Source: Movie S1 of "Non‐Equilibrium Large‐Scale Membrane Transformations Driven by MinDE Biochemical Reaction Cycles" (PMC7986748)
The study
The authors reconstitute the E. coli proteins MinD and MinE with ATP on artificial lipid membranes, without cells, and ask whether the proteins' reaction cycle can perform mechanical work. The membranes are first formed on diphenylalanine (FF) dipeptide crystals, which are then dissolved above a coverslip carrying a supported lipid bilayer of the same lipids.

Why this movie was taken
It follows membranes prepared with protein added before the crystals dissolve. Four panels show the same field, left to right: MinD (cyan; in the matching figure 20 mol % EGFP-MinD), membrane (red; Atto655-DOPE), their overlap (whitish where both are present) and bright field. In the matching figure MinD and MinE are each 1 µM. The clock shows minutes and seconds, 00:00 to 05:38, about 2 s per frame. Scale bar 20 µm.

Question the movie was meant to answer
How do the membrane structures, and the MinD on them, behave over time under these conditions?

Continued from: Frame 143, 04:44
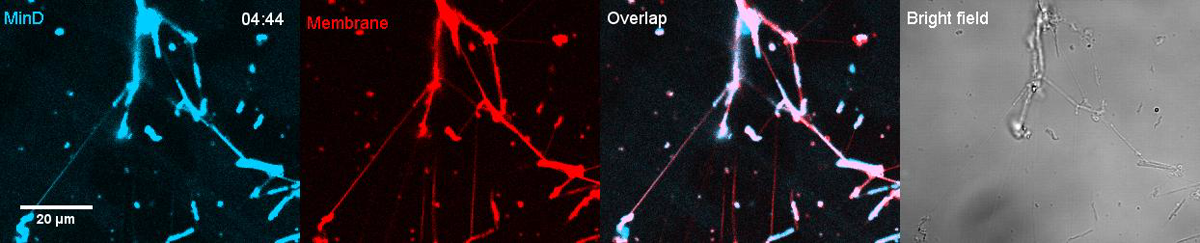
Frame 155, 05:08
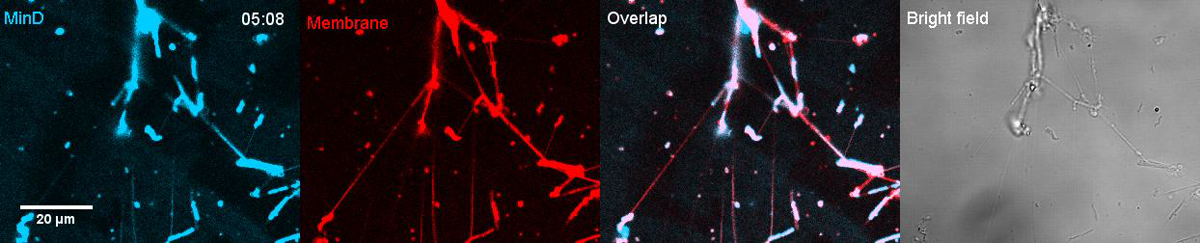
MinD enters a further round of cycling. The two threads below the network, nearly bare at 04:44, begin regaining MinD by about 04:52, carry it clearly by 04:56 and keep it through 05:08. Compared with their previous labelling from about 04:08, this again gives a repeat of roughly 45 to 50 s.

As they recover, MinD on the lower-left thread fades from 04:48 and is almost gone by about 05:04, while the thin MinD link on the neck of the trunk's tail also disappears. Membrane persists in both places. These opposite changes show local phase differences rather than bleaching or a global focus shift.

The central node springs back: it rises about 1.5 µm, two-thirds of it after 05:04, and moves back toward the trunk. The right-hand strand lengthens from 18.3 to about 20 µm as MinD on it falls by nearly half, far more than stretching by a tenth would dilute it. MinD also reappears on the thread toward the hook. The lower trunk swings about 0.5 µm toward the lower-left foot as that thread empties, with the hook still. Shortening with MinD bound and lengthening with MinD released repeat what the trunk's sway suggested, though cause and effect remain open.

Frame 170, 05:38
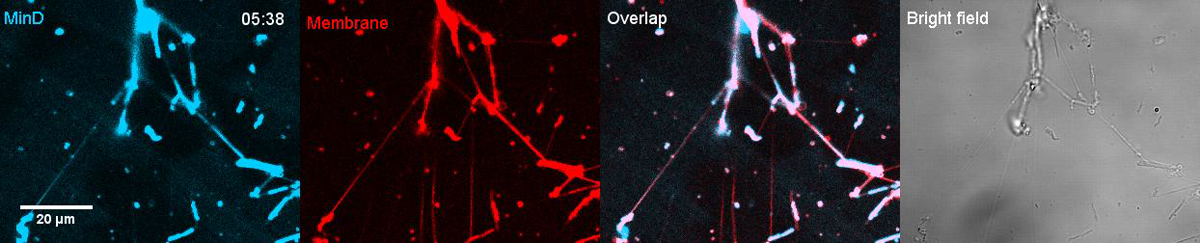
MinD completes another round of binding and release, and the network keeps swaying gently to the end. The two threads below the network keep their MinD until about 05:20, then lose it by 05:38 while membrane remains. Their previous loss was near 04:44, so the repeat is again about 50 s. The lower-left thread runs out of step: almost bare at 05:10, it regains MinD by about 05:22 and stays labelled to the end.

The haze shows the travelling wave: a dark zone around the lower-left thread moves outward, away from the trunk, as haze fills in behind it, before a new dark zone opens beneath the network. In this region the late waves run at about 0.8 µm/s with a spacing near 40 µm.

The central node rises a further 0.7 µm by 05:16 and moves about 0.8 µm back toward the trunk, so the right-hand strand lengthens to nearly 21 µm while poor in MinD; MinD then begins to refill it. The lower trunk swings about 0.5 µm toward the hook by 05:24 and back. The hook holds still. The rhythm matches the Min cycle, so MinDE-driven deformation is likely, but no comparison without cycling proves it here.

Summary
MinD-ATP binds membrane, and MinE triggers ATP hydrolysis that releases it; on flat bilayers this cycle makes waves. Here MinD coats a connected lipid network left by dipeptide crystals, densely on thick segments and sparsely on thin strands.

From 00:00 to about 00:52, the network is hauled along its trunk, fastest at the start (about 1.1 µm/s), while a hook and free beads stay put. The lower trunk rises about 20 µm: some 12 µm come from a pull on the upper trunk and 8 to 9 µm from shortening of the visible trunk. The hook's MinD-rich link parts between 00:28 and 00:30, and the upper node drops after 00:36 and again at 00:50–00:52 as its outer tether yields. Thereafter the trunk only creeps, another 6 to 7 µm by the end.

MinD cycles throughout. The diffuse haze, probably MinD on the supported bilayer, darkens and refills in travelling bands, and fine threads lose and regain MinD over persisting membrane every 45 to 60 s: the lower-left thread is bare near 00:31, 01:26, 02:20, 03:14, 04:14 and 05:10. Dense segments keep their MinD. From about 01:50 the trunk sways by 0.5 to 1 µm with the same period.

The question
The movie answers this largely. The membranes behave as a tensed, tethered tubular network that is hauled, sheds a contact and then creeps (00:00, 00:14, 00:40, 01:58). MinD's dense coat rides with its membrane, while MinD on fine threads and bilayer follows a Min wave, well seen at 03:16, 04:00 and 05:38. On the trunk's outer side late bands move at about 0.8 µm/s with a spacing near 40 µm; flat bilayers with the same MinD dose can give waves of about 30 µm (PMC5473585).

Small movements follow this rhythm while the hook and beads do not. The trunk leans toward the lower-left foot when that thread is bare, and the right-hand strand shortens to 18.3 µm as it gains MinD (04:44), then lengthens to nearly 21 µm as MinD leaves. This suggests mechanical work by MinDE but does not prove it: no field lacks MinE or ATP. The early hauling, in one direction over about one cycle, may instead come from tension, crystal loss or flow. In the companion protein-free recording, dissolving crystals leave spreading flat vesicles, so protein probably helps keep these membranes tubular.

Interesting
1. Thin, MinD-poor membrane changes length while MinD-rich segments keep theirs (00:34–00:52). A dense coat might stiffen membrane, or those segments may hold more lipid or residual crystal. The pattern is fairly sure, the cause is not. Pulling single tubes with optical tweezers at different MinD densities would test it.

2. The network sways at the Min period (02:20–05:38). MinD binding may change a tube's tension or preferred curvature, or a waving bilayer may tug on anchored feet. The shared period is fairly sure, the mechanism a guess. Adding MinE late, or replacing ATP with a non-hydrolysable analogue, while tracking the nodes would test it.

3. Neighbouring threads reload at different times as the haze passes (03:16–04:00), so the bilayer or solution probably coordinates them. Tubes suspended over a passivated, lipid-free surface would show whether they can cycle alone.

